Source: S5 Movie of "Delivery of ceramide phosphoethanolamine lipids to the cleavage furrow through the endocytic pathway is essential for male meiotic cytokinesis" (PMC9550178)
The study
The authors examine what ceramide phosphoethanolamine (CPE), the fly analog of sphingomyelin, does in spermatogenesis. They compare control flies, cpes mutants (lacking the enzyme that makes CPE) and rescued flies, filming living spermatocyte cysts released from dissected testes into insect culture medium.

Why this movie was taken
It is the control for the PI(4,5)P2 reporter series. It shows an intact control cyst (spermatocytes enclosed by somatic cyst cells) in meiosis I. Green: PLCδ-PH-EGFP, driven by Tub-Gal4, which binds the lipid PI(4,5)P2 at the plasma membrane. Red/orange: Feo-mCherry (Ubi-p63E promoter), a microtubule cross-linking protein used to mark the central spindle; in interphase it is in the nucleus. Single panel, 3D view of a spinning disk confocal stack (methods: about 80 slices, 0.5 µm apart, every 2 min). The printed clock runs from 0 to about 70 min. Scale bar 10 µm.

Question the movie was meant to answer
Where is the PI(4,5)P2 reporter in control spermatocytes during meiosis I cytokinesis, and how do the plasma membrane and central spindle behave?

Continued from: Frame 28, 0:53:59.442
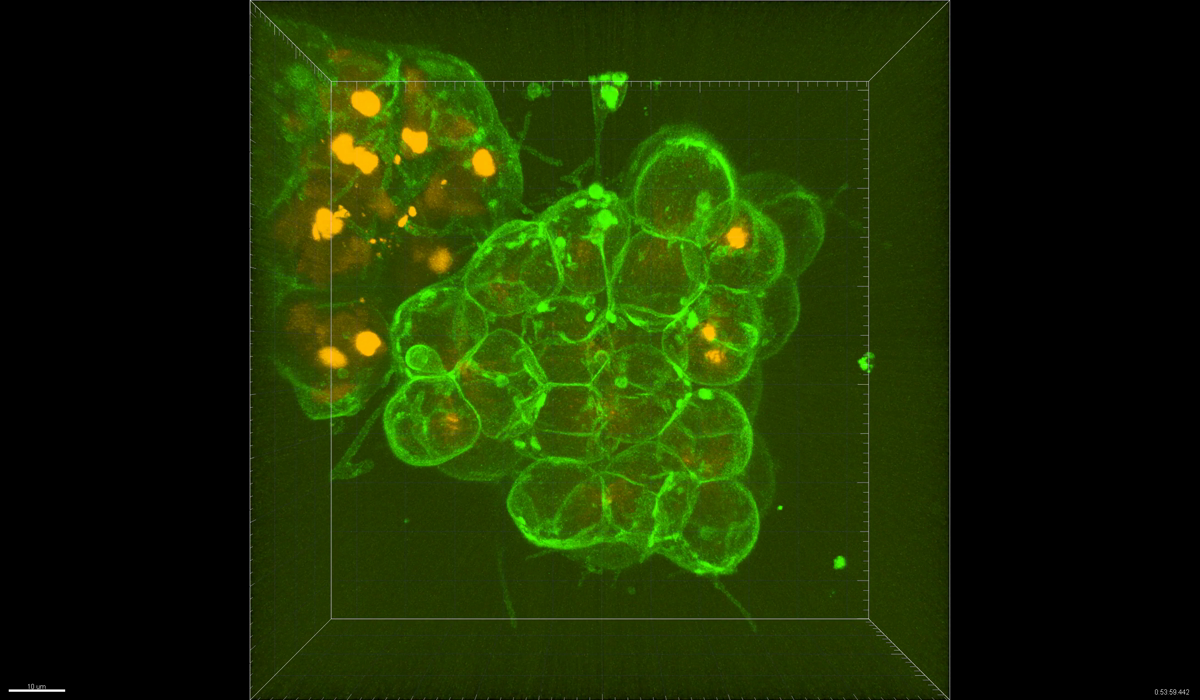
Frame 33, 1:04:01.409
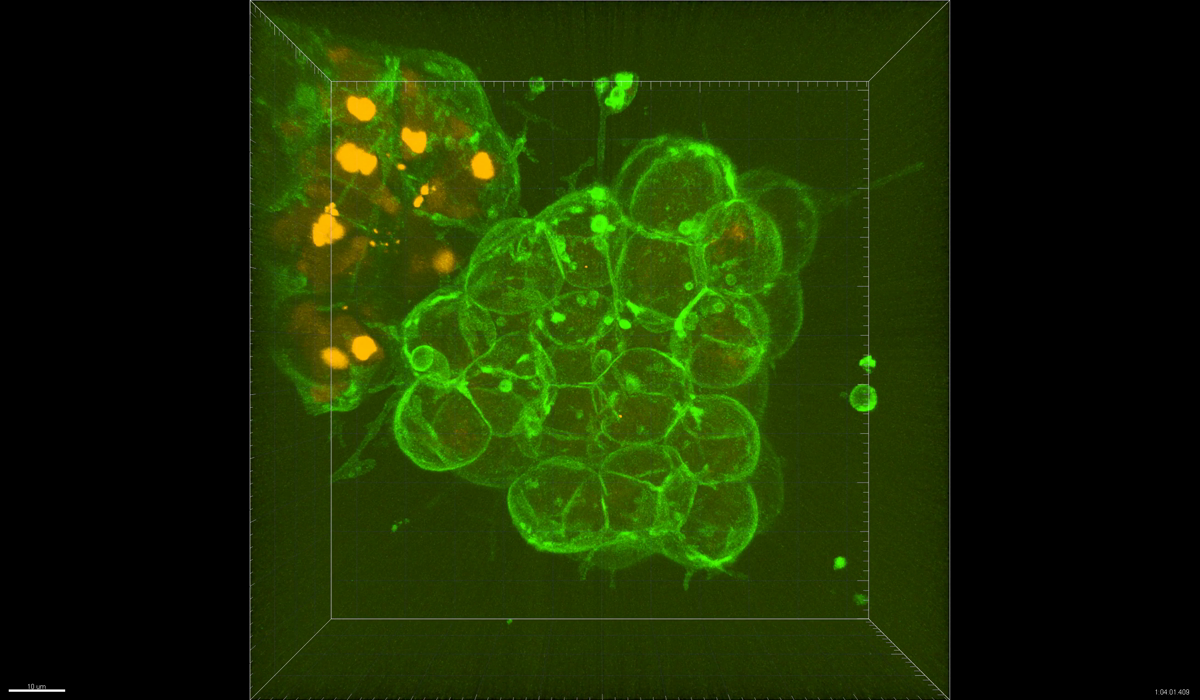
The last spermatocytes are dismantling their central spindles, ending midzone activity across the cyst. In the two overlapping right-hand sisters, both Feo plugs fray and dim to haze by about 60 minutes. The far-right laggard's bright plug loosens into puncta from 58 minutes and is only a faint trace by 64. The lower-left remnant also fades, while neighbouring interphase nuclei stay bright.

The laggard clears its midzone some 12-14 minutes after the leader, about the delay with which it formed its first short segments. Each cell therefore probably runs a similar-length programme from its own anaphase onset, rather than all responding to one late, cyst-wide signal.

No bright Feo nuclei have formed; Feo may be degraded, diluted, or not yet reimported so soon after division. PLCδ-PH still lines rounded, partitioned daughters without furrow regression, so PI(4,5)P2 and the partitions outlast the spindle. Small PLCδ-PH rings and puncta persist between cells, as does the left cell's sphere inside its membrane sleeve.

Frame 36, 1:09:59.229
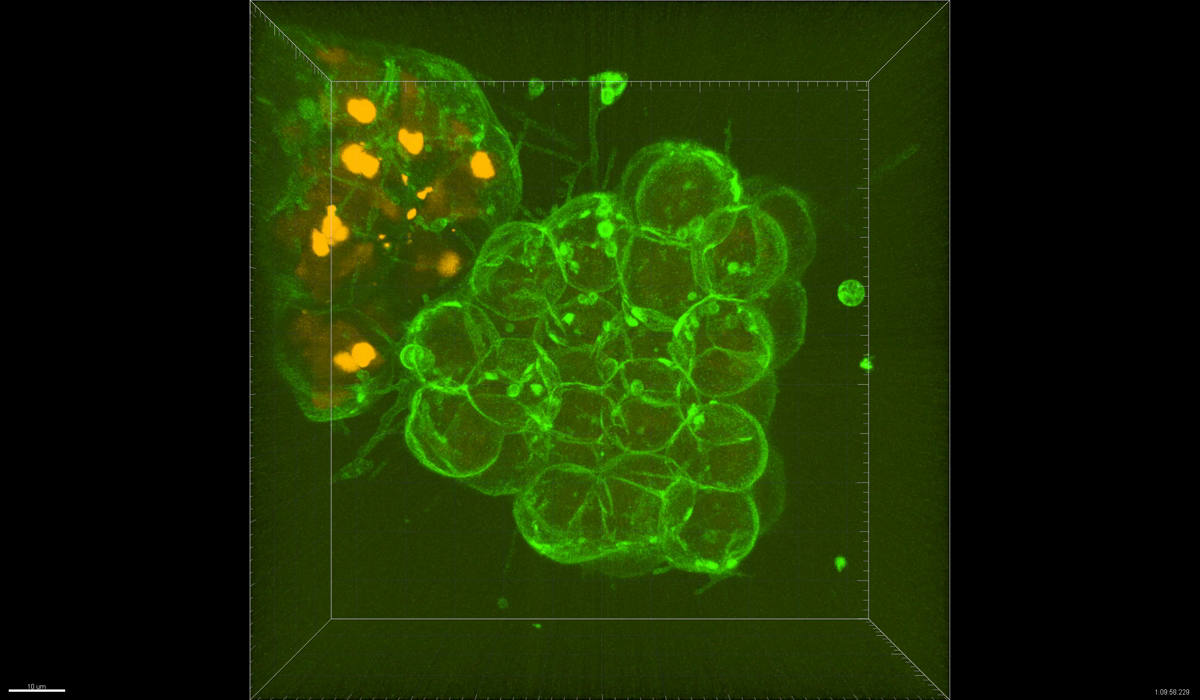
The cyst has left meiosis I cytokinesis, and its daughters now appear to be settling into interkinesis, which lasts close to an hour in fly spermatocytes [PMC5957430]. The far-right laggard's last Feo trace disperses by about 68 minutes, leaving no midzone in any sister, while neighbouring interphase nuclei stay bright. The daughters still form no bright Feo nuclei, so this movie leaves open whether Feo is degraded or simply diluted in the cytoplasm.

The daughters round up and shift slightly against each other, probably as cortical tension evens out after division. PLCδ-PH-lined partitions remain between them with no regression, so PI(4,5)P2 stays at the plasma membrane from before anaphase to after spindle disassembly, the control pattern for judging CPE loss. Stable ring canals are probable but unresolved.

The left cell's sphere shifts back to the cell's outer margin, where it sat before division, so it seems to have persisted beside the furrow without taking part in it. Thin PLCδ-PH-bearing processes extend outside the cyst, possibly from cyst cells.

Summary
Sister spermatocytes use Feo-crosslinked antiparallel microtubules as a central spindle, while a contractile ring (not labelled here) probably pulls in a PI(4,5)P2-bearing membrane. At 0 minutes Feo is diffuse and PLCδ-PH outlines unfurrowed cells. Feo gathers on fibres from about 6-8 minutes, and the leading cell has a midzone band by 14. By 20 minutes most sisters have bands or end-on rings, and early furrowing is probable. Rings and bands narrow together by 28 minutes, with clear membrane clefts in side-on cells, and become compact plugs by 34. Closure is steady at first and then slows; the lower-left ring goes from about 16.5 µm at 20 minutes to 9 at 30 and 4.5 at 44. At 46 minutes 16 plugs can be counted, including pairs stacked in depth, so the whole cyst divides. Leading midzones disperse around 50-54 minutes and the laggard's by 64-68. At 70 minutes rounded daughters remain separated by PLCδ-PH-lined membrane, without visible regression. Ring canal openings are unresolved here, but the study's control myosin movie (S2) shows small myosin rings persisting after Feo fades.

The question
The PI(4,5)P2 reporter stays at the plasma membrane throughout meiosis I cytokinesis, including the ingressing clefts and new partitions (0, 20, 28, 54 and 70 minutes). The membrane furrows while Feo organises into bands and rings (20 minutes), compacts (28), and then disperses after partitions form (54-70). The movie answers this clearly for overall location and sequence. It answers only partly whether PI(4,5)P2 is enriched at the furrow. Cleft membrane is about as bright as free surface, whereas earlier work with a PLCδ-PH reporter described furrow enrichment in wild-type spermatocytes [PMC4006750]; overlapping membranes, display saturation and the lack of a reference membrane marker could hide or mimic it. One control cyst cannot show what PI(4,5)P2 or CPE does.

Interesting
1. Sisters divide out of step. The far-right cell forms short Feo segments about 12-14 minutes after the leader, although it appears to lie against it, and clears its midzone with a similar delay. Each cell may run its own timer from anaphase onset. Confidence is high for the lag, moderate for the timer. Test: track cyclin B-GFP in every cell and map ring canals to ask whether onset spreads between connected sisters rather than merely touching ones.

2. Daughters lose midzone Feo without regaining bright nuclei by 70 minutes. Feo may be degraded, diluted, or kept out of nuclei during early interkinesis. Confidence is high for the absence, low for the cause. Test: follow photoconverted Feo with a nuclear-envelope marker into meiosis II, with and without proteasome inhibition.

3. PLCδ-PH rings and puncta persist between daughters. A sphere at the left cell is present from the first frame to the last, about 5 µm across and holding smaller rings early, about 4 µm and wrapped by a membrane sleeve late. It predates the furrow, so it is not a bleb made by cytokinesis; it could be a large vesicle or a cell fragment. The small rings could be endocytic vesicles, folds or ring-canal membrane. Confidence is high for the sphere's persistence, low for identities. Test: add Pavarotti or anillin to mark ring canals, external dextran to mark uptake, and a PI(4,5)P2-nonbinding PH control.

